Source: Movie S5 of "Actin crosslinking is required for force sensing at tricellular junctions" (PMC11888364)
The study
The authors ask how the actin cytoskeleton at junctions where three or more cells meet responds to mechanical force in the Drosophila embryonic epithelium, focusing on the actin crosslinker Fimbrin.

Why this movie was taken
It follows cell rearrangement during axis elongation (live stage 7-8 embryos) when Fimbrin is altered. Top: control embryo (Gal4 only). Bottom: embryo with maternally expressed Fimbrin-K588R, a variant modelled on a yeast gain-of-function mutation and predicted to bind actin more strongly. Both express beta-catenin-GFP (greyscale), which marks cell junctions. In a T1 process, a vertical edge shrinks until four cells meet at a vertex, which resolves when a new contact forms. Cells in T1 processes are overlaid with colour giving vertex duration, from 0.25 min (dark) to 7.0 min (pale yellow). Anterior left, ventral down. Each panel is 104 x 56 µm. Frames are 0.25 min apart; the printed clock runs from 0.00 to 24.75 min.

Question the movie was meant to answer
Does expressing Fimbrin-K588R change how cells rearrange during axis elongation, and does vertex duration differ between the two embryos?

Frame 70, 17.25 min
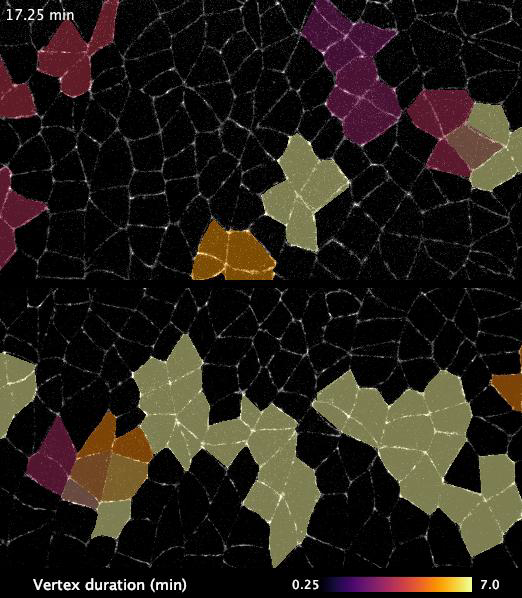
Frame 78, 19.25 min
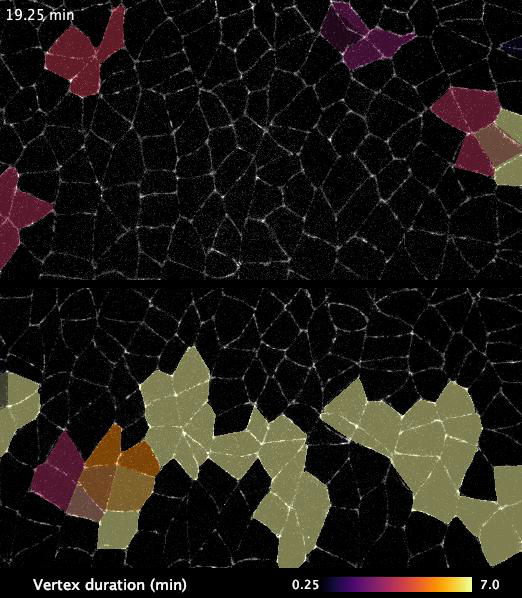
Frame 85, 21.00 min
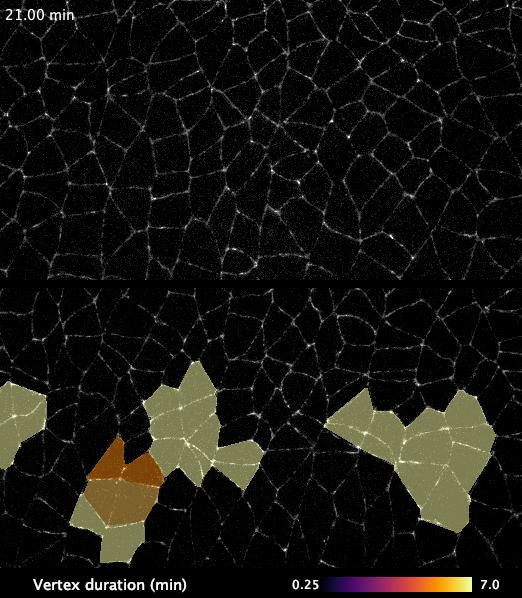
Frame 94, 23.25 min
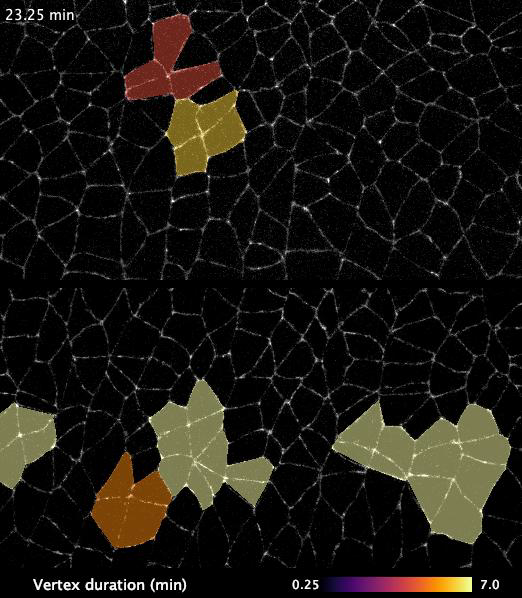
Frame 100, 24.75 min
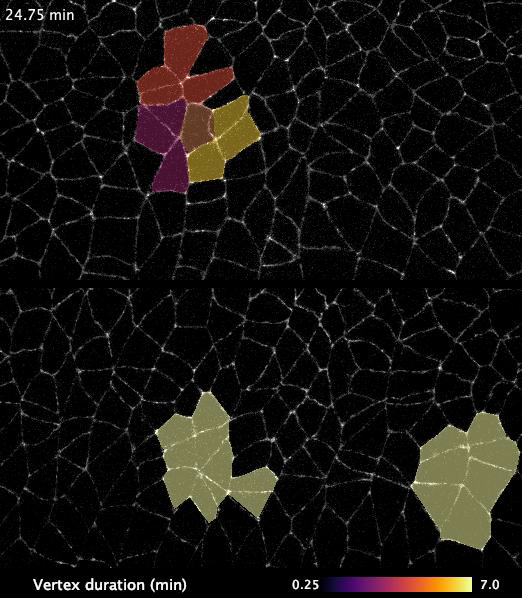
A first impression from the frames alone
Variant cells also seem to stop entering T1 processes, not only to stall inside them. Seen: after the posterior dorsal group joins at about 17.00 min, the only variant gain is one near-minimal group near the anterior edge. None is gained from about 19.25 to 24.75 min. The dorsal cells that enter view as the sheet drifts ventrally stay unmarked, while the control still starts three dorsal exchanges after 21.00 min. The notes also measure variant elongation falling close to zero over the same period. Inference: the phenotype may have a second, later component, in which vertical edges fail to contract to a vertex. Stalled clusters could stiffen the sheet and block further convergence, or the variant actin could weaken myosin-driven edge contraction. The notes stress that convergence is intact, which fits the first half of the movie better than the second.

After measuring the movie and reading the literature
Late drop in cell rearrangement is already plotted
In the one embryo shown with the stickier actin crosslinker, the coloured overlay stops adding rearrangements late, but its cell edges were already shrinking more slowly than in the control embryo from the start, and the paper already plots rearrangements levelling off early.

What could not be tested comes first: there is one K588R movie, so stage alignment, replication and late myosin are out of reach. Everything measured here is one embryo against one.

The reader noticed that the K588R embryo gains almost no coloured rearrangements after 17 min and inferred a second, late defect in which edges stop contracting. The overlay claim holds: 0 new variant groups from 19.25 min, against 3 in the control after 21 min. But wild type in Movie S4 also gains 0 of its 44 after 18.25 min, and vertex duration was scored on 30-40 hand-selected edges per movie. I infer that the overlay shows that sample.

I segmented and tracked cells independently of the overlay. Late elongation is low: AP strain 0.006 per min against 0.022, having been 0.025 against 0.033 early.

Vertical edges were slow in the variant from the start: -0.245 um/min (149 edges) against -0.364 (145) early, -0.081 (123) against -0.146 (116) late. The variant-to-control ratio is 0.67 early and 0.56 late, a change of 0.84 [0.41-1.51]. Edges reaching a vertex per 3-min window number 9/140 against 27/134 early, 8/104 against 7/108 mid and 2/122 against 5/115 late. This does not show a distinct late stop.

Several results point the other way. A different windowing gives a late ratio of 0.40. The variant's 19-22 min rate includes zero. Hand-screened contractions after 19.25 min are about 2-3 against 6-7, and only one clear unmarked variant contraction was found after 17 min, with one modest case. Detector recall is 25 of 39. An extra late deficit is therefore neither shown nor excluded. Edges beside coloured clusters are not the slowest, so local blocking gains no support; global stiffening is untested.

The paper largely covers the finding with more embryos. Fig. S7G-H plots K588R rearrangements near control for about 10 min and then flattening, ending near 0.87 against 1.33 per cell; Fig. 4J shows elongation separating likewise. The text reports fewer rearrangements without discussing timing. Its single-edge myosin measures are not significantly changed, which argues against weak contraction without testing the late window.

The nearest other paper opened is the Sidekick study, where slow vertex resolution lowers intercalation.

Verdict: the halt is real in the overlay and the decline is real in the tissue, but the decline is already plotted. What remains is slower edge contraction from the outset in one embryo, which disagrees with the paper's early averages and may be staging.

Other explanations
(a) A genuine extra late fall in T1 entry in K588R, about 40% as a component (may coexist with the best explanation). For: Fig. S7H, by eye, adds about 0.04 T1/cell in K588R vs 0.14 in control from 20 to 30 min, after near overlap to 10 min; late strain; 2-3 vs 6-7 late contractions; 2/122 vs 5/115 edges. Against: no detectable change in edge-shortening ratio; S7H SEM bands overlap; both curves flatten.
(b) Stalled clusters block neighbours, about 15%. Against a local effect: late variant edges adjacent to the overlay shorten at -0.114+-0.024 (n=52), far ones at -0.038+-0.024 (n=67), opposite to prediction; but edges inside it are also slow, -0.046+-0.028 (n=63). Incomplete overlay biases this; global stiffening is untested.
(c) Weaker myosin-driven contraction, about 15%. Against, from the paper: single-edge polarity, turnover and recoil not significantly changed; cables longer and more contractile. Not measured in the late window.
(d) Annotation stopped and nothing else, about 10%. Against: strain really falls, and unmarked variant contractions are few.
(e) End-of-clip censoring: weak; a control group starting at 23.0 min carries a long-duration colour, so scoring ran beyond the clip, but very long events could still be missed.
(f) Staging or general slowness of this embryo: cannot be excluded with n=1, and could explain the early deficit, which the paper's averaged curves lack.

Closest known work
Nearest: PMC11888364 (source, opened). Same genotype and process; Figs. S7G-I and 4J already plot the early flattening. Left over: naming it as an entry defect separate from stalling, and the speed of vertical-edge shortening, seen here in one embryo.
PMC6894751 (Sidekick, opened, passages): loss of a tricellular vertex protein slows vertex resolution (median 5 vs 4 min), reduces intercalation strain and plots T1 curves over 30 min; in its model a T1 delay has little effect on the initial phase of extension. Same kind of phenotype; different gene and loss of function.
PMC6683744 (Krueger 2019, opened, passages): Fimbrin organises contractile actomyosin, but in cellularization, without rearrangement.
PMC4775222 (opened, but the passages returned were only references; judged on its abstract): contractility around vertices promotes new-edge assembly. PMC6131156 (not opened, abstract only): actin turnover and the Canoe link in wing rearrangement.

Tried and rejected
Contact-loss detector without track cleaning: late counts of 15 variant vs 11 control were rejected after crops showed mis-segmented variant cells. Cleaned counts are 36, 21, 18 control vs 13, 19, 11 variant in 1-10, 10-16 and 16-24.75 min, with some errors left. Cluster-driven local arrest: not supported. A special arrest in the dorsal third: not supported, late -0.064+-0.023 (n=67) dorsal, -0.046+-0.018 (n=82) middle, -0.100+-0.050 (n=33) ventral. Fewer edges at risk: not the cause of slower shortening, since initial lengths match (3.56 vs 3.58 um late), but at-risk edge number does fall in the variant in the last 3 min (68 vs 88), which could lower late counts. New horizontal edges also lengthen less in the variant at 19-22 min (0.027, n=36, vs 0.156 um/min, n=50), so slow extension need not come from entry. Intensity was not used, because the movie is histogram matched.

